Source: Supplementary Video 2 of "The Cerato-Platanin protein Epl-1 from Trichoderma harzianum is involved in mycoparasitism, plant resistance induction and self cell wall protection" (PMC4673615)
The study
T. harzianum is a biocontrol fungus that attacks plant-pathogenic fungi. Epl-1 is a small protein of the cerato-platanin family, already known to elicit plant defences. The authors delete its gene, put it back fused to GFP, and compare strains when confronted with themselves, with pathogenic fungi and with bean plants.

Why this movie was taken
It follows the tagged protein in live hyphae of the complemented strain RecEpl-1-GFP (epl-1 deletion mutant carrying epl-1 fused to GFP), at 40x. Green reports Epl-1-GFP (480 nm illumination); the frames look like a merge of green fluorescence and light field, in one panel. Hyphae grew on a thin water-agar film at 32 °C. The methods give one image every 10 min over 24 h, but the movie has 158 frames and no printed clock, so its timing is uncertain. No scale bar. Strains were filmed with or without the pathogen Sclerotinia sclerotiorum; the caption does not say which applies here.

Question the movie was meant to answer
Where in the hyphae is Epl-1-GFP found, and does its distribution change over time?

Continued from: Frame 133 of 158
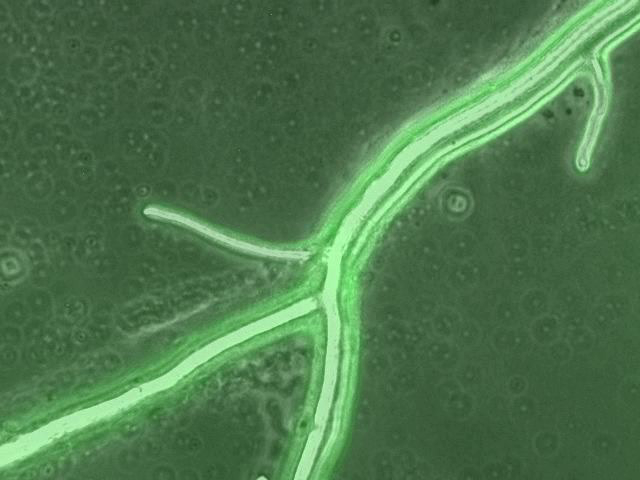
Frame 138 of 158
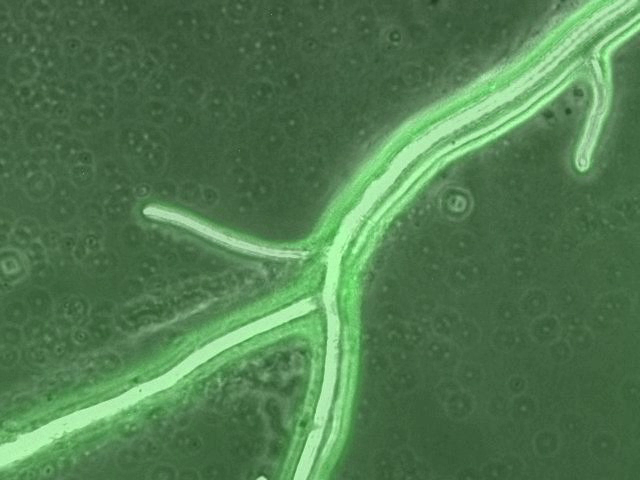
The surviving hyphae are holding steady: no further compartment empties, both side-branch tips stay in place without gathering Epl-1-GFP, and the dead hypha neither refills nor visibly breaks down further. The central hyphae and the branch near the fork keep their labelled contents and firm outlines, so their septa and membranes probably remain sealed. Within this field, death has thus stayed confined to one hypha and its apparent continuation since the burst of failures around frames 99 to 103.

Epl-1-GFP signal widens and strengthens slightly along the emptied flank and around the fork, continuing the rise that began near frame 127. Protein released by living neighbours could contribute, but the fine margin lines of the upper bundle and the texture inside the branch beside it soften too, as in earlier reversible swings. Focus or overlay balance therefore remains the likelier cause, and the survivors show no clear redistribution of the protein.

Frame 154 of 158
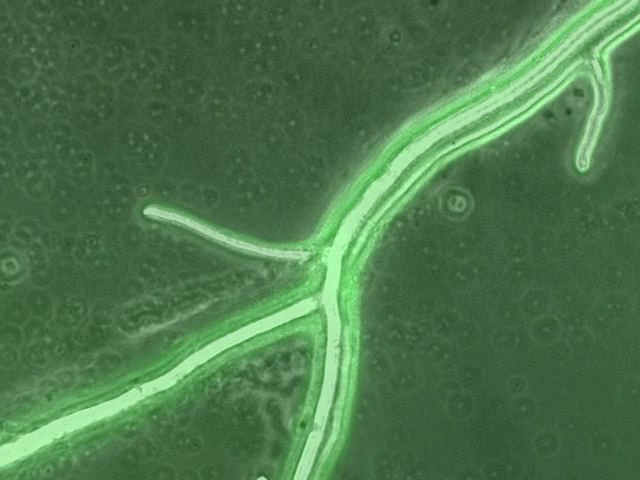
The surviving hyphae stay intact, arrested and apparently sealed off from their dead neighbour. No further compartment empties, the dead hypha does not refill, and both side-branch tips keep their places without gathering Epl-1-GFP. Death therefore still looks confined to the compartments that failed earlier, as closed septa and separate walls would allow.

Epl-1-GFP signal around the fork and along the bundle flanks stays broad through frame 151, then narrows by frame 154 as the surroundings darken and the upper bundle's margins separate into finer lines. This reverses the rise that began near frame 127, and particles beside the bundle sharpen in the same frames, so focus remains a better explanation than secretion followed by loss. Signal stays strongest along the flanks of the survivors, so protein may still be held near their surfaces.

The pale hyphal interiors owe most of their brightness to the light field, and their Epl-1-GFP signal is weaker than at the margins. No lasting redistribution is visible, but in a compressed, merged view a modest enrichment at tips or septa could be missed.

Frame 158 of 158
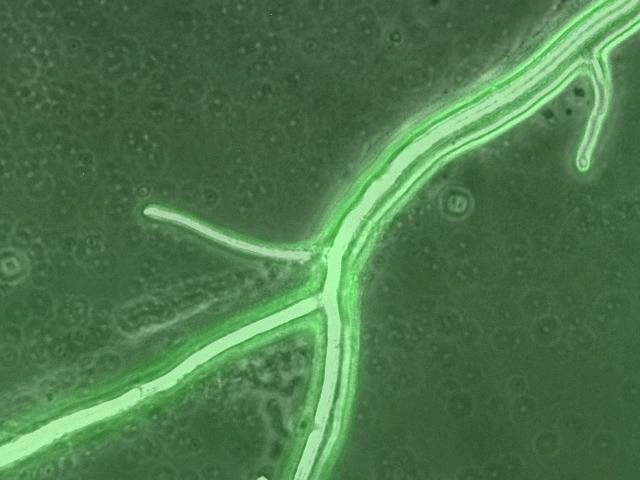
The surviving hyphae finish the movie intact, arrested and still labelled: no further compartment empties, the dead hypha does not refill, and neither side-branch tip has advanced. The glow over the emptied flank keeps narrowing slightly while the upper bundle's margins and the outline of the branch beside it sharpen, continuing the reversible swings that fit focus or overlay balance better than Epl-1-GFP moving.

In the lower-left bundle, the long-standing dark cluster now resolves partly into a fine line crossing the hypha. That favours a septum, perhaps with organelles beside it, over a free group of granules. The cross-line above the fork also persists. Granules in the central hypha, which crept toward the fork before its neighbour died, have barely moved since.

Over the whole movie, Epl-1-GFP appears along entire hyphae, strongest near their margins, with no lasting shift to tips or septa. The only durable change is loss of signal where compartments died, including most of their margin signal, which suggests that much of the protein was held by intact cells, probably in peripheral cytoplasm or loosely at the surface. Wall-bound or secreted protein remains possible, because this view cannot resolve wall from membrane or the cytoplasm just beneath.

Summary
The *Trichoderma harzianum* hyphae act as walled, pressurised tubes divided by septa, so compartments can share cytoplasm yet die separately. From frame 1 to 158, both side branches stay arrested and Epl-1-GFP signal runs along whole hyphae, strongest near their margins. Swings in the surrounding glow follow focus, and sudden steps at frames 28, 49 and 112 affect the whole field, so neither shows pulses of secretion. Growth has stopped but the contents still move: organelles or vacuoles travel inside the outer hypha early on, and granules in the central hypha creep toward the fork until about frame 98.

The decisive event comes late. At frame 99, a compartment of the outermost upper hypha fails between two existing cross-lines, and by frame 100 it is an empty ghost with a bright cap, probably a turgid neighbour bulging at the septum. At frame 102 the next compartment up loses its structure while its label mixes inward, as does a stretch of the lower-left bundle. At frame 103 the compartment through the fork empties and the cap collapses. In the companion low-magnification film of the same hyphae, one more compartment farther up empties at frame 107. At ten minutes per frame, this would run from about 16 to 18 hours, but the timing is uncertain. The dead wall then frays, while adjacent hyphae and the branch near the fork stay filled to frame 158, probably isolated by walls and plugged septa.

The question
The movie answers this partly. Epl-1-GFP signal appears along entire hyphae, including both side branches, with no clear gathering at tips or cross-lines (frames 1, 28, 69 and 158). When focus is sharpest (frames 1, 95 and 126), the signal is stronger at hyphal margins than in the interiors, whose paleness is mostly light field. That fits wall, membrane or a thin layer of cytoplasm around vacuoles. When compartments die (frames 99 to 103), about three quarters of the margin signal disappears, and in one compartment it first mixes inward. This suggests that much of the protein was held by intact cells rather than firmly bound to the wall. Some may still be in the wall or secreted, and edges facing water may look brighter for optical reasons. No lasting redistribution is visible in living hyphae. An untagged strain is not shown, so natural fluorescence is not excluded.

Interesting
1. One hypha dies compartment by compartment while its neighbours survive (frames 99 to 103, and 107 in the companion film). This could reflect ageing, light stress, injury or programmed death. I am confident of the collapse, but not of its cause. A viability dye, reduced-light controls and comparison with wild type and untagged complementation would test this; a Woronin-body marker would test septal sealing.

2. Both side branches stay arrested from start to finish, yet keep their labelled contents. They may be dormant, starved or inhibited by light. Arrest is fairly certain if frames are ten minutes apart. Adding nutrients or lowering illumination, with a tip-vesicle marker, would show whether growth can resume.

3. Internal movement changes before and after the death. Traffic in the doomed hypha wanes by about frames 70 to 85, well before it fails, while granules in the central hypha drift toward the fork by a third to half of its visible width by frame 98, fastest after frame 79, and then almost stop. Failing energy supply could precede lysis, and the central flow could depend on pressure shared through the mycelium. I am confident of the movement, less so of the link to the death. A vacuole dye, a mitochondrial potential dye and laser-killed neighbours would test it.

